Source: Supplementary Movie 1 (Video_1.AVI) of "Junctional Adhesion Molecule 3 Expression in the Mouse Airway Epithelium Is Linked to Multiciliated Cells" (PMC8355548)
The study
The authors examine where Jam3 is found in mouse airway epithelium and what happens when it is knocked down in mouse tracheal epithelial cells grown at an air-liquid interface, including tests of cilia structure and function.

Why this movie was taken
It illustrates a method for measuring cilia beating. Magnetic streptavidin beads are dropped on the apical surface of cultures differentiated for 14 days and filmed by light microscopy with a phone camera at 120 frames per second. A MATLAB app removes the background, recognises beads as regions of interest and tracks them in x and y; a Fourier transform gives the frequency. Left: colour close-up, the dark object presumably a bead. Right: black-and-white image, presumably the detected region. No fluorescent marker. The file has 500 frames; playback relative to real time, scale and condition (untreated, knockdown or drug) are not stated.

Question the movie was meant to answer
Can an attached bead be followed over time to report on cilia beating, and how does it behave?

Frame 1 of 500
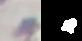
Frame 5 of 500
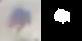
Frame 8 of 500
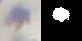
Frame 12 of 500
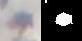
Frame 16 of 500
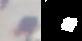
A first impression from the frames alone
Two loads one or two bead widths apart keep different, stable rhythms without visible entrainment. Seen: over the record the bead makes about 33 excursions (mean 15.0 frames), while the edge body comes into view 25 times (mean 19.8 frames, little scatter), and their relative phase slips continuously. Known: cilia on one multiciliated cell generally beat in close coordination, and nearby cilia can couple through fluid or mucus. Inference: the two loads probably report separate cells or patches, or similar cilia under very different drag. The scale is unknown, so they could even lie on one cell, which would be more surprising. The ratio is near 4:3, but the bead slows by about 4% while the edge body does not, which argues against rational locking. If every bead reports its own local, load-dependent rate, a culture average hides real variation.

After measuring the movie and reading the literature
Two nearby beads beat at different speeds
In one 500-frame film of a lab-grown mouse airway lining, a tracked bead and a second dark body about two bead-widths away both swing steadily, but one swings about a third faster and neither pulls the other into step.

Two things this movie cannot test come first: whether the two bodies sit on different cells, and whether rate or load makes them differ. There is one pair, in one movie, without scale bar or cell outline, and no second movie.

The first reader's observation is correct. In raw colour pixels the tracked bead swings about every 15 frames, and a dark body at the upper-left corner comes and goes about every 20. All 33 bead excursions are 14-16 frames apart and all 25 corner appearances 18-21 frames apart. The slower rhythm sits only in the corner, while other sampled background carries the bead's frequency. It therefore does not come from the mask, camera shake or repeated frames, and so regular a return to one place is not loose debris.

The bodies slide past one another by 7.4 cycles in 470 frames. The bead slows by about 4% while the edge body speeds up by about 2%. The near 4:3 ratio is not locking: its index is what two uncoupled drifting clocks give. One other ratio, 7:9, reached p = 0.03 uncorrected, but its phase slips 4.6 cycles.

"Without visible entrainment" holds; "without coupling" would be too strong. Simulated mutual coupling of 0.3 of the frequency difference never gave modulation as small as observed in both bodies (0 of 300 runs), but 0.2 did in 8.7%. Against my reading, the edge body's modulation lies just above its no-coupling band (95.3rd percentile). The bead leaks slightly into the largest corner window, which could cause this, but faint coupling is not excluded.

The best reading is two bead clumps carried by different cilia groups, probably two cells. Independent drivers are shown; separate cells are inferred. Supplementary Figure 5B shows many irregular clumps, so loads may differ, and single mouse tracheal cilia slow at higher viscosity (PMC6197291).

The source paper does not discuss neighbouring beads in the passages I read, but Figure 4H plots measurements spread over about 8-16 beats per second, so the variation is visible there. Stable, patchy frequencies with only local synchrony are documented in zebrafish (PMC9940908), and within-field scatter in mammalian airway culture (PMC10394421). What is left is one clean but ordinary example.

A practical point: Methods give 120 frames per second and Supplementary Figure 5A gives 240. The pair would be 8.0 and 6.1 Hz or 15.9 and 12.1 Hz; only the second puts both within Figure 4H. The ratio, 1.32, is unaffected.

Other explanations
1. Artefact of cropping, background subtraction or thresholding. For: body at the crop edge, mask intermittent. Against: rhythm is in unthresholded colour pixels, regular, confined to the corner. About 2%.
2. Loose debris passing through. For: only part is seen. Against: 25 returns at 19.75 +/- 0.72 frames to one place. About 2%.
3. Similar cilia slowed by a heavier clump. For: in PMC6197291 higher viscosity lowered single mouse tracheal cilium frequency from 4.9 to 3.0 Hz. Against: nothing available; untested. About 35%, compatible with separate cells.
4. Both loads on one cell. For: scale unknown. Against: cilia on one cell tend to share a rate (PMC9940908, zebrafish). About 15-20%; untested.
5. 4:3 or other rational locking. For: 7:9 index p = 0.03, one of six ratios computed, uncorrected. Against: 3:4 equals uncoupled drift; every ratio slips 1.4 cycles or more; the clocks drift oppositely. About 2%.
6. Weak coupling without entrainment. For: edge-body modulation at the 95th percentile of null. Against: bead modulation ordinary (71st percentile), permutation p = 0.25 and 0.26, possible optical leakage. About 25%; cannot be excluded below 0.3 of detuning.

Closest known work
Nearest: PMC9940908 (opened), zebrafish nose and adult brain: beat frequency is heterogeneous, stable and patchy, one cell's cilia share a rate, synchrony is local (about 20-30 micrometres). Same: stable different rates without global synchrony. Differs: species, tissue, no bead loads, no pairwise phase-slip test.
PMC10394421 (opened passages): mammalian airway cultures, frequency maps and scatter within a field. Differs: no pair or phase analysis.
PMC6197291 (opened): bead on a single demembranated mouse tracheal cilium; viscosity lowers frequency. Same: bead report and load dependence. Differs: isolated cilium.
PMC11444503 (not opened; abstract): adjacent airway cells beat slightly out of phase in metachronal waves, unlike the free slip here.
PMC7616087 (not opened; abstract): multiciliated cells interact through flow, Xenopus.
Left as new: only one loaded pair in mouse airway culture followed through 7.4 slip cycles, with an upper bound on coupling.

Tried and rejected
Thresholding artefact (rejected: raw pixels). Repeated frames (none exact). Whole-field shake as source of the edge rhythm (rejected: confined to the corner). 4:3 locking (rejected). Interval versus the other body's phase (p = 0.25, 0.26).
Changed on re-checking: my first bound of 0.2 of the detuning came from a one-way simulation of the bead only. The two-way test excludes 0.3, not 0.2, and the edge body's modulation lies marginally above its null.

